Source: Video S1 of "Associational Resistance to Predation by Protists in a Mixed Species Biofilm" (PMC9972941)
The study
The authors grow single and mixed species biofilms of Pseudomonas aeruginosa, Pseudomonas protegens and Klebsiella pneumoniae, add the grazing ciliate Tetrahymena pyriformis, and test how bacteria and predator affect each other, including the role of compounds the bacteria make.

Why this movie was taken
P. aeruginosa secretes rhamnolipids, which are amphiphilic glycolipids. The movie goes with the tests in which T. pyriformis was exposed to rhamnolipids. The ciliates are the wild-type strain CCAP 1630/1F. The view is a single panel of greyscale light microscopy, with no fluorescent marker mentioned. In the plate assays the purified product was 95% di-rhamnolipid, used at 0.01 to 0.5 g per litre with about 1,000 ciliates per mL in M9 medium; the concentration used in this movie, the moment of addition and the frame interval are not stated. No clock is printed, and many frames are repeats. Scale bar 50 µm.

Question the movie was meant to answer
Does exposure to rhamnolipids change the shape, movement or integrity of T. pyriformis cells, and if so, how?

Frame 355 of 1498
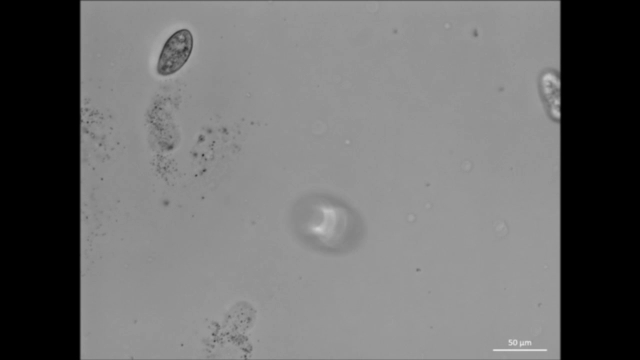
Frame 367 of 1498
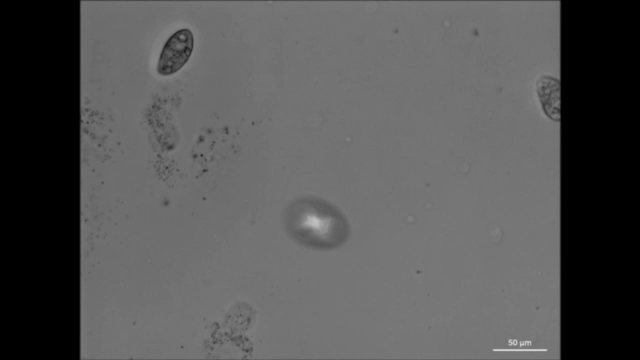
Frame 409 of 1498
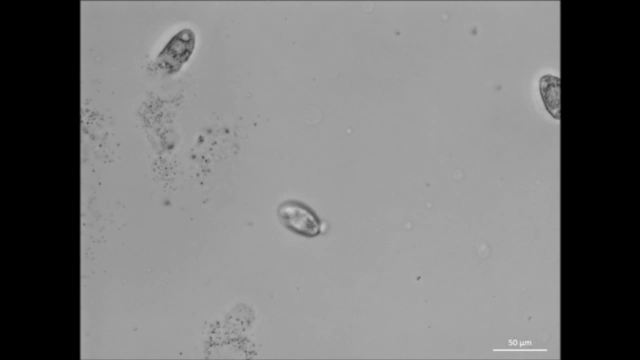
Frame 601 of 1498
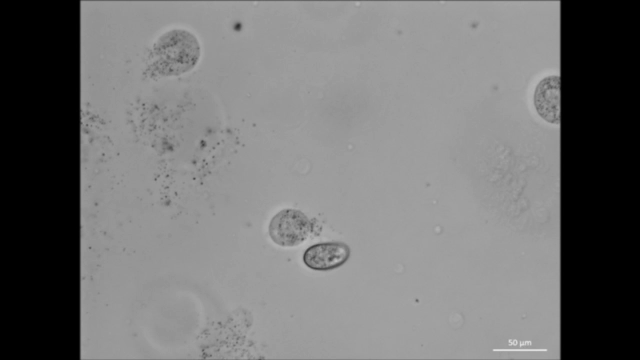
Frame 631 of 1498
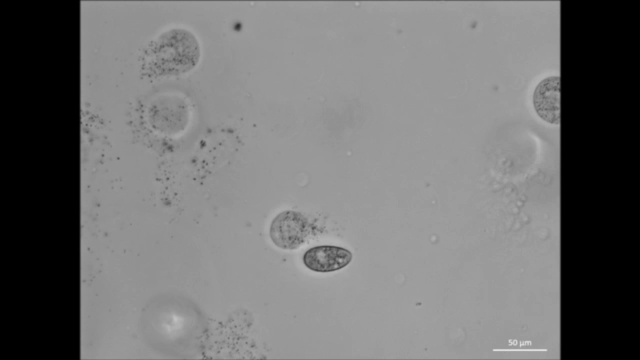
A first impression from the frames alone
Cell bodies keep swelling after their surface is already open. The third ciliate spills granules across one end by about frame 409, then swells to about 44 µm by 601. The central cell leaks from one pole from about 428 and still swells to about 38 µm. A simple osmotic bag with a hole should lose pressure and shrink. The cytoplasm may behave as a swelling gel (a Donnan or poroelastic network still held by the cortex), or extruded material may plug the hole. The gel option is notable because swelling would then not need an intact membrane, so swelling alone would not show that the bilayer is closed. The order is seen; the mechanism is inference.

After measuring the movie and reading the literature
Leaking ciliates keep swelling after first spill
In one movie of rhamnolipid-treated ciliates, the four cells measured that spilled granules early (of about twelve looked at) all went on to enlarge in outline by 1.3 to 2.1 times, but whether their membrane was still open at that time, and why they enlarged, cannot be told.

The decisive tests, dyes of two sizes, osmolyte or salt changes and a focus series, do not exist for this movie. The one indirect test, whether spilling stops while the body swells, came out against simple plugging in two of three cells. The mechanism is therefore open.

The order itself is real. In 4 of 4 early leakers measured, the outline enlarges after the first spill. The third cell's tip breaks between frames 373 and 379, earlier than first reported; its outline drops by 6-15% depending on the tracking, then grows from 821 to 1500 µm², its short axis going from 25 to 41 µm. The central cell grows 1.65-fold, the second 1.3-fold, and the first 2.1-fold, part of which is tilt. About twelve settled cells were looked at, so this is a minority pattern. Two measured cells, and four more by eye, swell with no visible spill. The two measured ones reach 1.8- and 2.0-fold at similar peak rates, and one bursts only when nearly spherical. A spill seems neither needed for swelling nor enough to stop it.

Granules outside the third cell rise about threefold during swelling in most region settings, then faster after frame 619. The central cell's rise to about frame 517 and then level off. The first cell's stay flat or fall. Old granules drifting outward may add to the rise, but I can no longer claim that the hole closes. Water entering over the whole surface faster than thick cytoplasm leaves a small hole would explain both groups, and I put osmotic swelling of this kind at about 50%.

A swelling gel remains possible, at about 25%. Granules inside the third cell spread nearly with its outline early on (1.12 against 1.14, correlation 0.95), but non-spilling cells do so too, some later fits disagree with the outline, and the pattern ends at the null level. Flattening is a third option: at fixed volume the third cell would have to thin from 25 to 14 µm. Outline area is seen; volume is not. Granules say nothing about ions or small molecules.

The paper states swelling and lysis on contact; its only figure of this test, S2, gives survival, and Figs. 5 and 6 show no cell shapes. Nystatin-treated cells that leak and reseal are the nearest case opened, but they shrink at rupture. What is left is a small measured detail: in some ciliates, spilling comes before most of the swelling. It is seen in four cells of one movie with no clock and no control.

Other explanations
1. Swelling gel, no closed membrane needed: about 25%. For: spill area rises while the body grows in 2 of 3 cells; interior granules spread nearly with the outline (third cell from f415, lag 24: area ratio 1.12 against 1.14, correlation 0.95; lag 60, 0.79 against 0.34-0.50 for unrelated textures). Against: both measured cells with no visible spill do the same, so the test does not discriminate; the third cell later falls to the null level (0.41-0.47), and the first cell is at or near it (0.33-0.62). Affine ratios also miss the outline ratio in some windows (third cell 0.90 against 1.24), so the fit is not always sound.

2. Flattening on glass without volume gain: about 17%. At fixed volume, height would fall from 25 to 14 µm (third) or 27 to 17 µm (central). No focus series, so open. Against: rounding a prolate cell at fixed volume would reduce its outline area (geometry), and final shapes are near-round with an edge halo.

3. Early spill is expelled vacuole or secreted material, not a breach: about 5%, higher for the cells other than the third. Against in the third: tip outline is lost and internal bodies move into the gap.

4. Measuring artefact (tilt, focus, contour including plume): about 3% for the whole trend; tilt does affect the first cell and plume inflates third-cell area.

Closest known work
Nearest opened: PMC5082891 (passages read): nystatin on CHO cells, osmotic swelling, slow ruptures with leakage and resealing. Same: surface-active agent, leak, survival of the body as a unit. Differs: the cell-vesicle shrinks at rupture; enlargement of an already leaking body was not described in what I read. What is left as new: that order, in four ciliates, with sizes.
PMC4197780 (passages read): lipid vesicles swell, open a pore, lose part, reseal and swell again; resealing within about 1 s, no cytoplasm. My spill data do not show such resealing.
PMC9972941 (source): swelling and lysis stated, no order or sizes.
PMC10657445 (passages read): PEG4000, not PEG400, delays membrane permeabilisation in necrotic mammalian cells; the kind of test needed.
PMC4863597 (passages read): glycolipid lyses Dictyostelium; no swelling order in what I read.
PMC8649806 (abstract only): poroelastic volume control in intact cells.
No direct match in searches on permeabilised gel swelling or ciliate lysis.

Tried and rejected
Plugging or resealing as the main account: proposed in the first draft, weakened because third-cell spill rises in all 12 settings and central spill rises to f517. First contour fit had wrong seeds, second lost elongated cells; replaced by a check. Spill with a moving body mask contaminated by the body and a swimmer; it gave negative body-spill correlations (-0.29 to -0.40 third, -0.15 to -0.30 central) and is not used. Summed phase darkness not used as mass. Granule correlation beats its null early but does not separate leaking from other cells. Eight further cells were judged by eye only, not tracked.

